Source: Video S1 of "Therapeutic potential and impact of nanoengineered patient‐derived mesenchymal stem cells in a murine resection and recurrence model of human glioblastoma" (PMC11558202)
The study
The authors use polymer nanoparticles carrying plasmid DNA to engineer human adipose-derived mesenchymal stem cells (MSCs) from several donors to make the protein BMP4, and test them against patient-derived glioblastoma cells in culture and in mice after tumour resection.

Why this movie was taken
To place MSCs in a surgical cavity, the authors embed them in TISSEEL, a clinical fibrin glue. Here MSCs given the control plasmid (mCherry, red; no BMP4) are in a small TISSEEL bubble (by the methods, 2.5 × 10^5 cells per 10 µl) set in a culture well with medium. Red fluorescence is overlaid on transmitted light (grey); the picture appears to be a mosaic of adjoining fields. By the methods, images were taken every 20 min for 48–96 h. The caption says 20×, the methods 10×. Donor, exact medium (serum or glioma-conditioned) and scale are not given; no clock is printed.

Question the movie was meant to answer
How do MSCs embedded in the fibrin gel behave over time in culture?

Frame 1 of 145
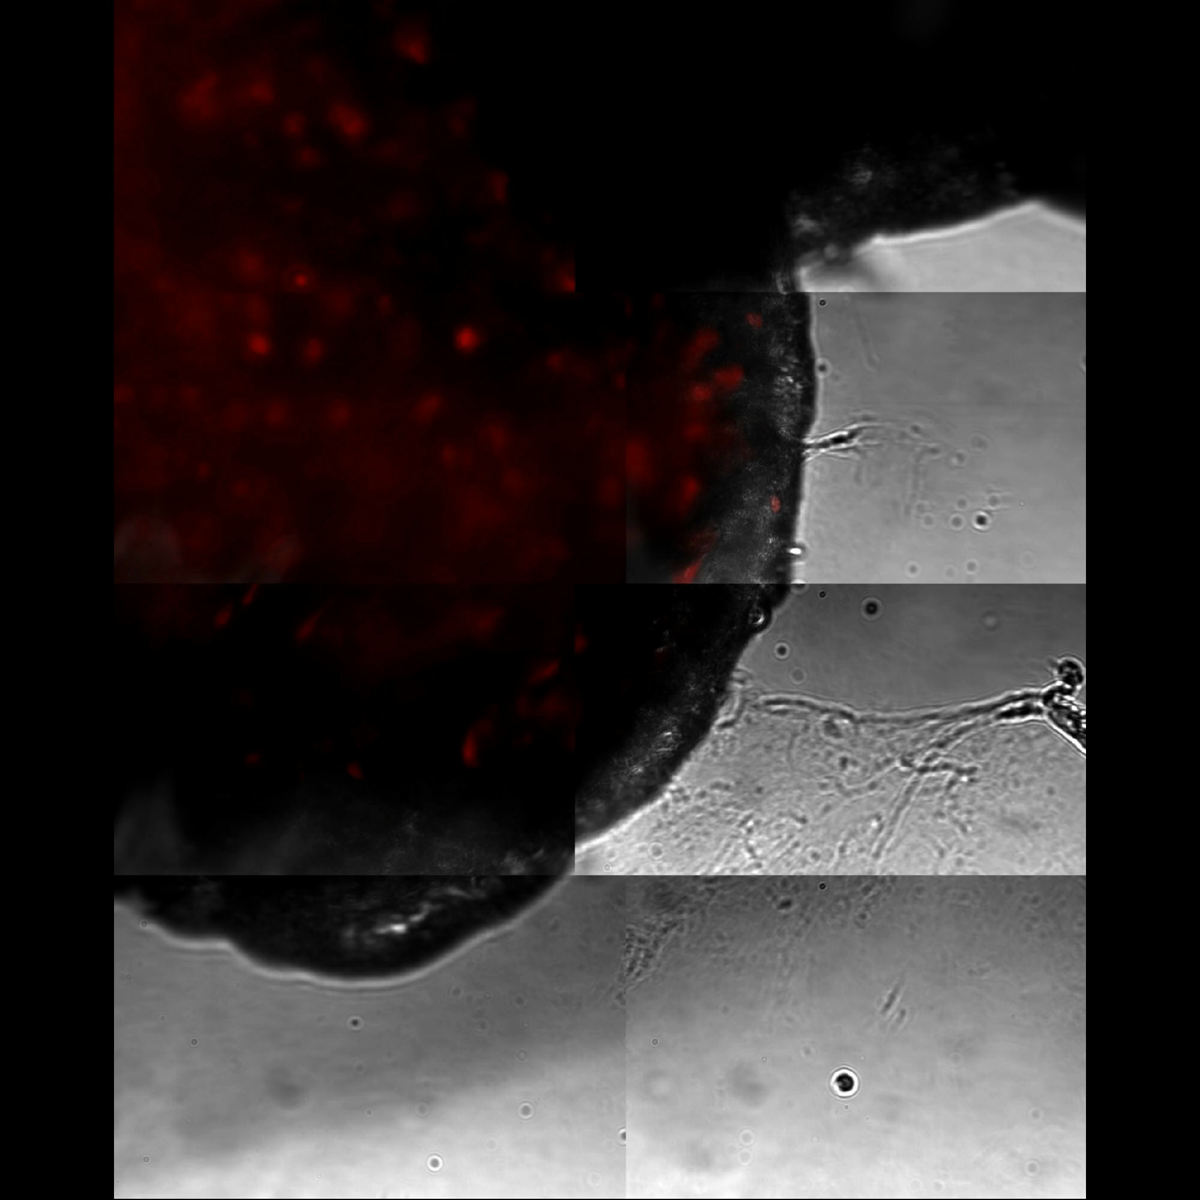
The system is a drop of clinical fibrin glue loaded with human adipose-derived MSCs. In TISSEEL, thrombin cleaves fibrinogen into fibrin, which factor XIII cross-links into a dense mesh; the added aprotinin slows its breakdown by plasmin. In other fibrin gels, MSCs grip the mesh through integrins, spread, pull on the fibres and clear a path with plasmin and membrane-bound metalloproteinases. The movie tests whether cells in this clot stay alive, stay trapped, or crawl out, which they must do if they are to reach residual tumour from a surgical cavity.

At the start, the MSCs are confined to the clot. mCherry, which marks only cells expressing the plasmid, appears in many separate cells inside the gel and in none on the open well floor. Most look compact, as expected of cells recently cast in suspension, though thickness and defocus blur their outlines. A few toward the lower rim are already elongated, so some may have begun to spread along fibres. The clot is thick and scattering enough to block transmitted light, and its edge is sharp and intact. The strands reaching from that edge carry no visible mCherry; they are probably stray fibrin, although unlabelled cells cannot be excluded.

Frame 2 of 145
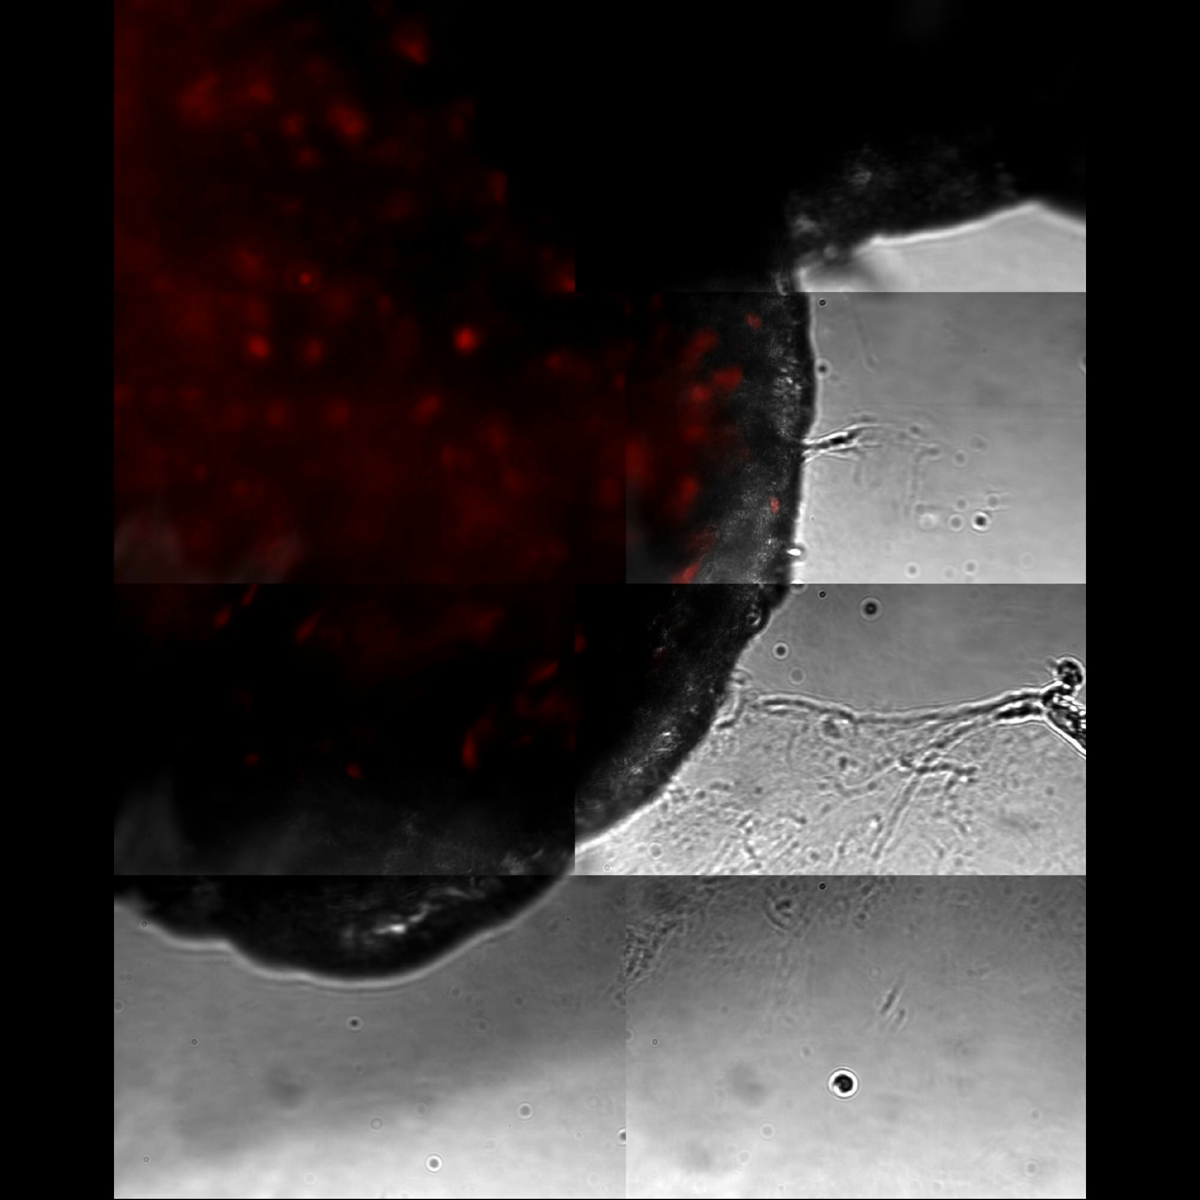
The MSCs stay where they were, held in the clot, over what the methods suggest is about 20 minutes. The mCherry-positive cells keep their places and shapes, including the elongated ones toward the lower rim and the one nearest the edge, and none has crossed onto the open floor. That fits MSC migration in other fibrin gels, where a cell must grip fibres and cut or squeeze through the mesh, usually over hours, so one interval cannot separate trapped cells from slow ones. Steady mCherry says little about health this soon, because the protein is long-lived.

The clot edge as a whole has neither receded nor been drawn inward, so there is no visible sign of fibrin breakdown or of cells contracting the gel. The one local change is a small refractile bump on the flank, which bulges slightly less; it could be an air bubble left from mixing the glue, now dissolving, or a bleb on an unlabelled cell. The strands outside hold their form, which mildly favours stray fibrin over crawling cells, although a spread, resting cell could look just as still.

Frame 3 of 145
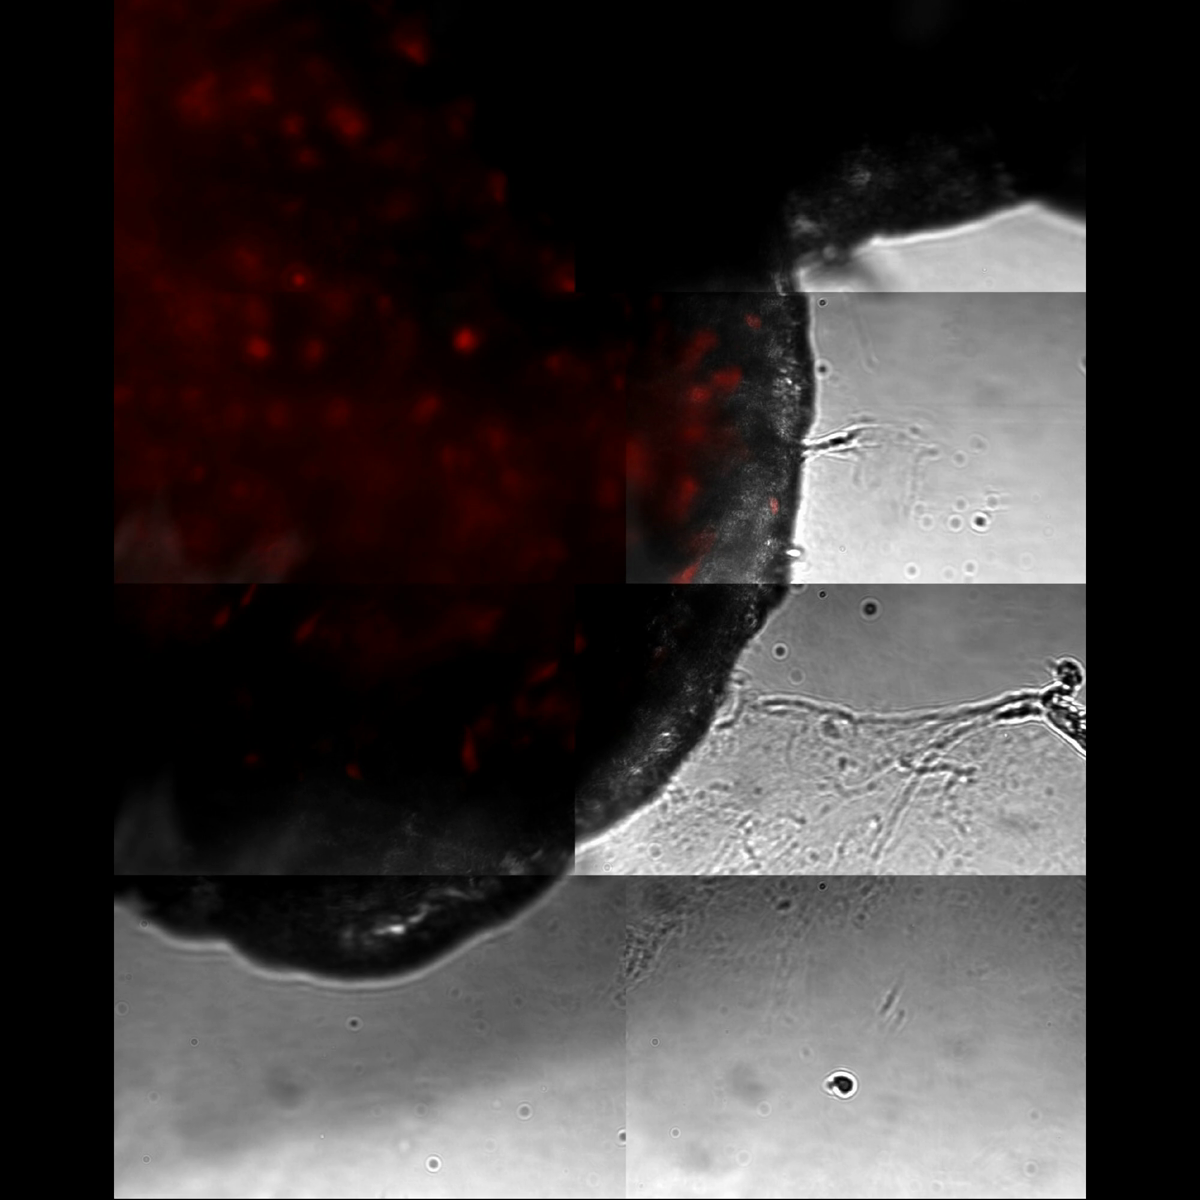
The clot still holds its MSCs after roughly another 20 minutes. Nearly all the mCherry-positive cells, including the elongated ones near the lower rim, keep their positions and outlines, and none has crossed the edge. The rim holds its line except at the refractile bump on the flank, which has shrunk further. A bulge that drains away while the gel beside it stays put fits a dissolving bubble or a retracting bleb better than fibrin breakdown or contraction of the gel.

One small, sharp mCherry-positive body deep in the labelled group has shifted by about half its own width while its neighbours stayed put, so the gel as a whole did not move. The step reverses a slightly smaller one made in the interval before. Going out and back is more like a labelled fragment or rounded cell loose in a fluid pocket than a cell migrating in one direction.

On the open floor, an isolated rounded body without visible mCherry has changed outline, with a small bulge on one side. That could be membrane blebbing in a rounded cell, or debris turning over.

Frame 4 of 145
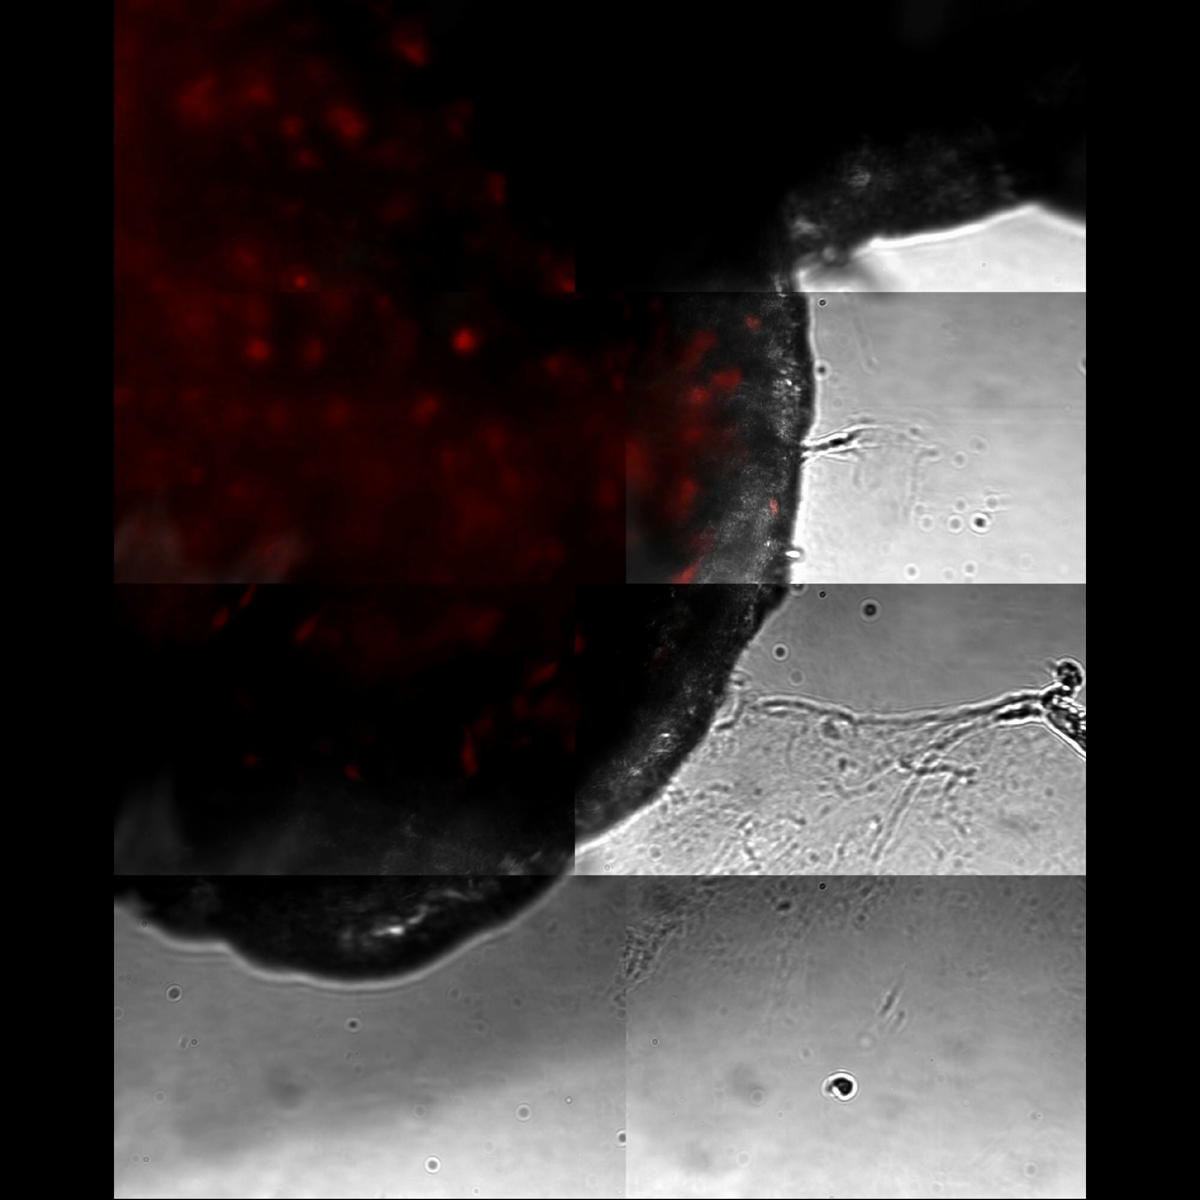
The MSCs remain inside the fibrin clot, but one has perhaps begun to move. The brightest elongated mCherry-positive cell near the lower rim stretches a little and edges toward that rim, by roughly a tenth of its length beyond the drift of the whole field, while the labelled cell nearest the edge and most others keep their places. So small a step could be a spindle-shaped MSC starting to pull itself along fibres, or only a change of shape.

The clot margin holds its line, suggesting that neither fibrin breakdown nor cell traction has deformed the gel as a whole. The refractile bump on the flank is almost gone and the rim there is now flush, as expected if a bubble dissolved or a bleb drew back.

The small, sharp mCherry-positive body deep in the group moves only slightly this time, with no consistent direction so far, which favours a loose fragment or rounded cell over migration. On the floor, the rounded body keeps its bulge and its place, so blebbing remains unproven. The strands are essentially unchanged, while small specks that come and go below the clot are probably drifting debris.

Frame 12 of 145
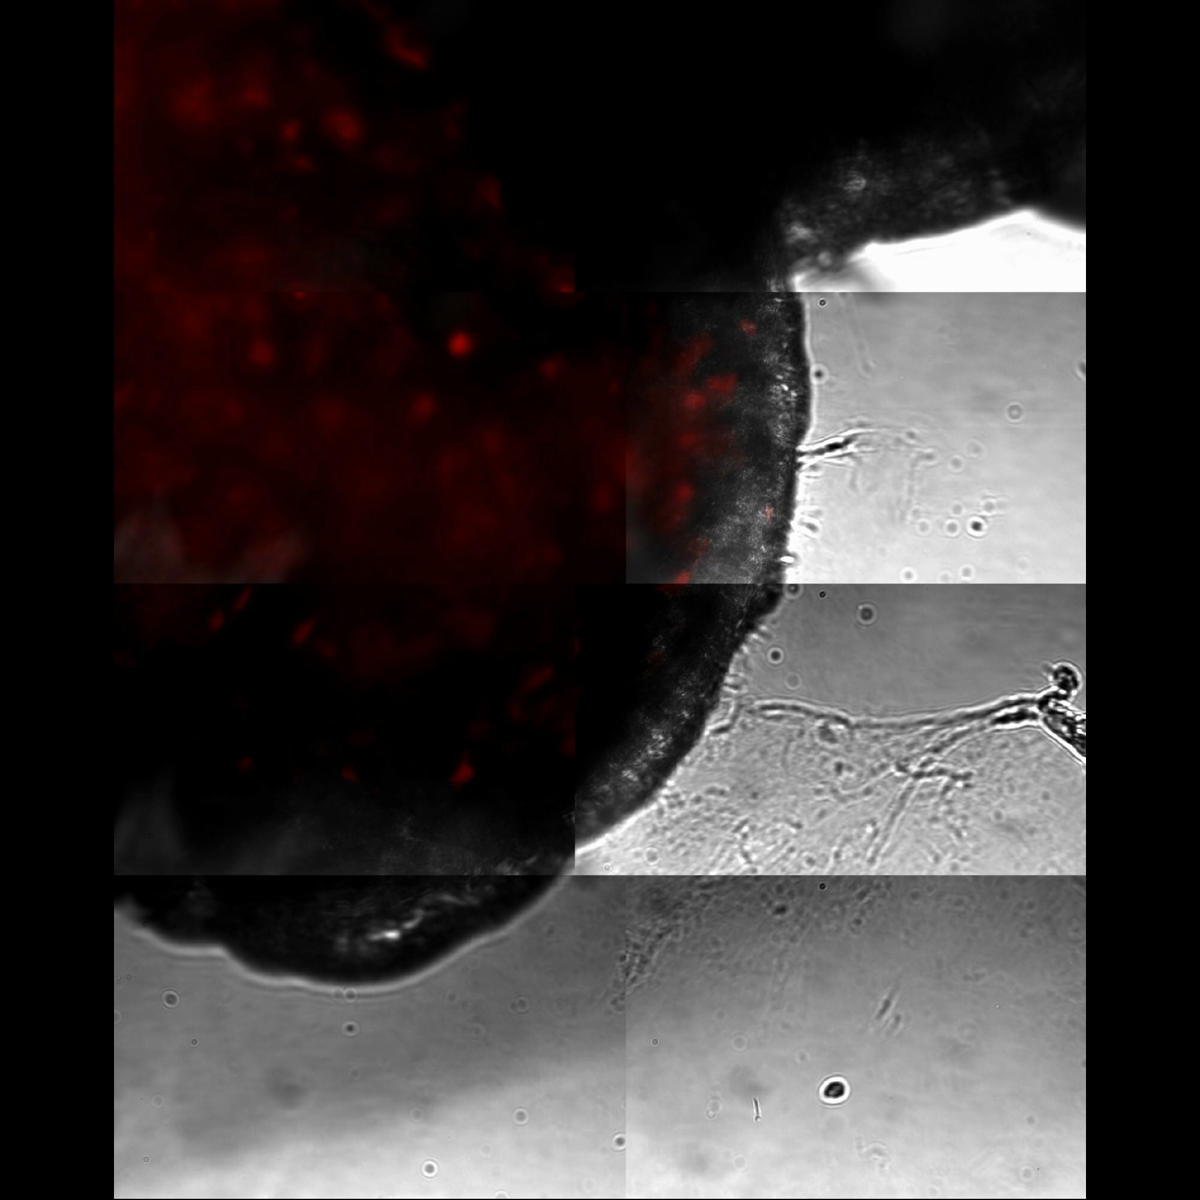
The clot margin has begun to send out projections, the first sign that cells inside may be reaching its surface. Over what the methods suggest is about 2 h 40 min, short, fine spikes appear and lengthen along the rim facing the open floor. They start beside the mCherry-positive cell nearest the edge, which has become thinner and more angular, and also form a little farther down. Their gradual, persistent growth suits MSCs pushing actin-driven protrusions through the mesh. The spikes show no visible mCherry, so they may be too thin to show it or belong to unlabelled cells; fibrin fibres freed by local plasmin digestion remain possible.

Deeper in the gel, one elongated cell near the lower rim has shifted its bulk toward that rim and broadened at its leading end, probably migrating. Most others move only with the slight drift of the whole field, and no whole cell body has visibly left. The margin shows no clear contraction or bulk dissolution, so any breaching is local.

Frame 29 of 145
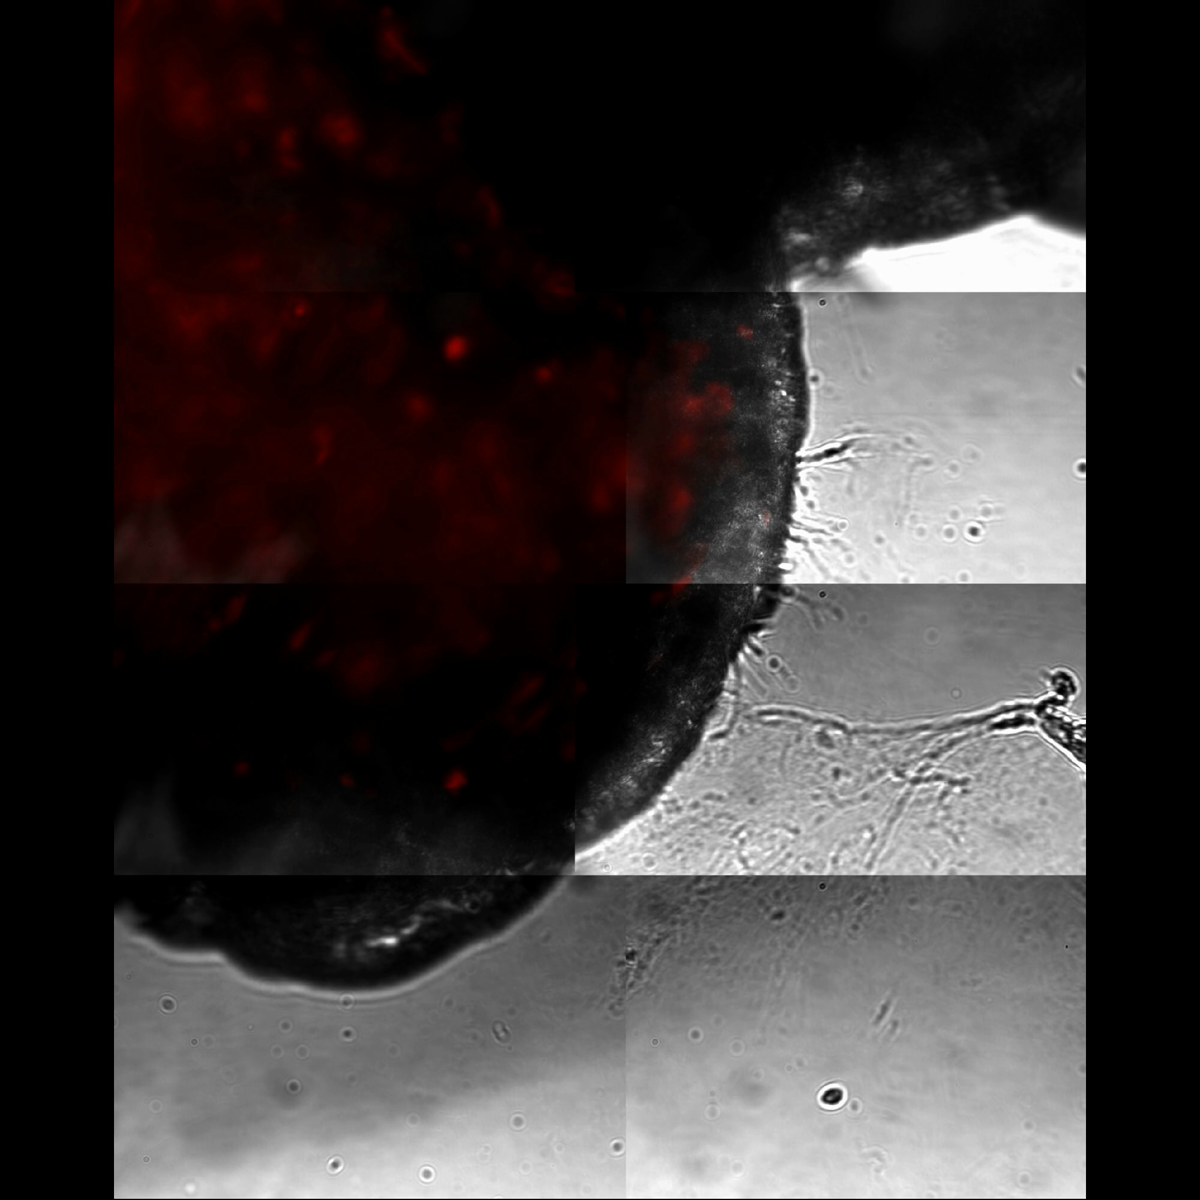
MSCs are probably now extending out of the clot along one flank. Over what the methods suggest is about 5 h 40 min, the short spikes there lengthen into longer, partly branched processes, and new ones join them farther down the rim. The rim itself does not recede, so continued outward growth favours actin-driven cell protrusions over fibrin fibres exposed by digestion. The older strands barely change, which fits stray fibrin.

The processes still show no visible mCherry, and the labelled cell near the edge stays inside and has dimmed to about half its starting brightness. They may therefore come largely from cells that did not express the plasmid, or be too thin to show it. No cell body has clearly emerged. The lower margin stays smooth, so escape probably depends on local gel structure or cell density.

Deeper in, several labelled cells look more elongated, consistent with spreading in the mesh. The labelled cell that had been travelling toward the lower rim becomes compact and slows to about half its earlier displacement in twice the time, so it probably met denser fibrin or paused between bouts of migration. In other fibrin gels, denser matrix does slow MSCs (PMC6164849).

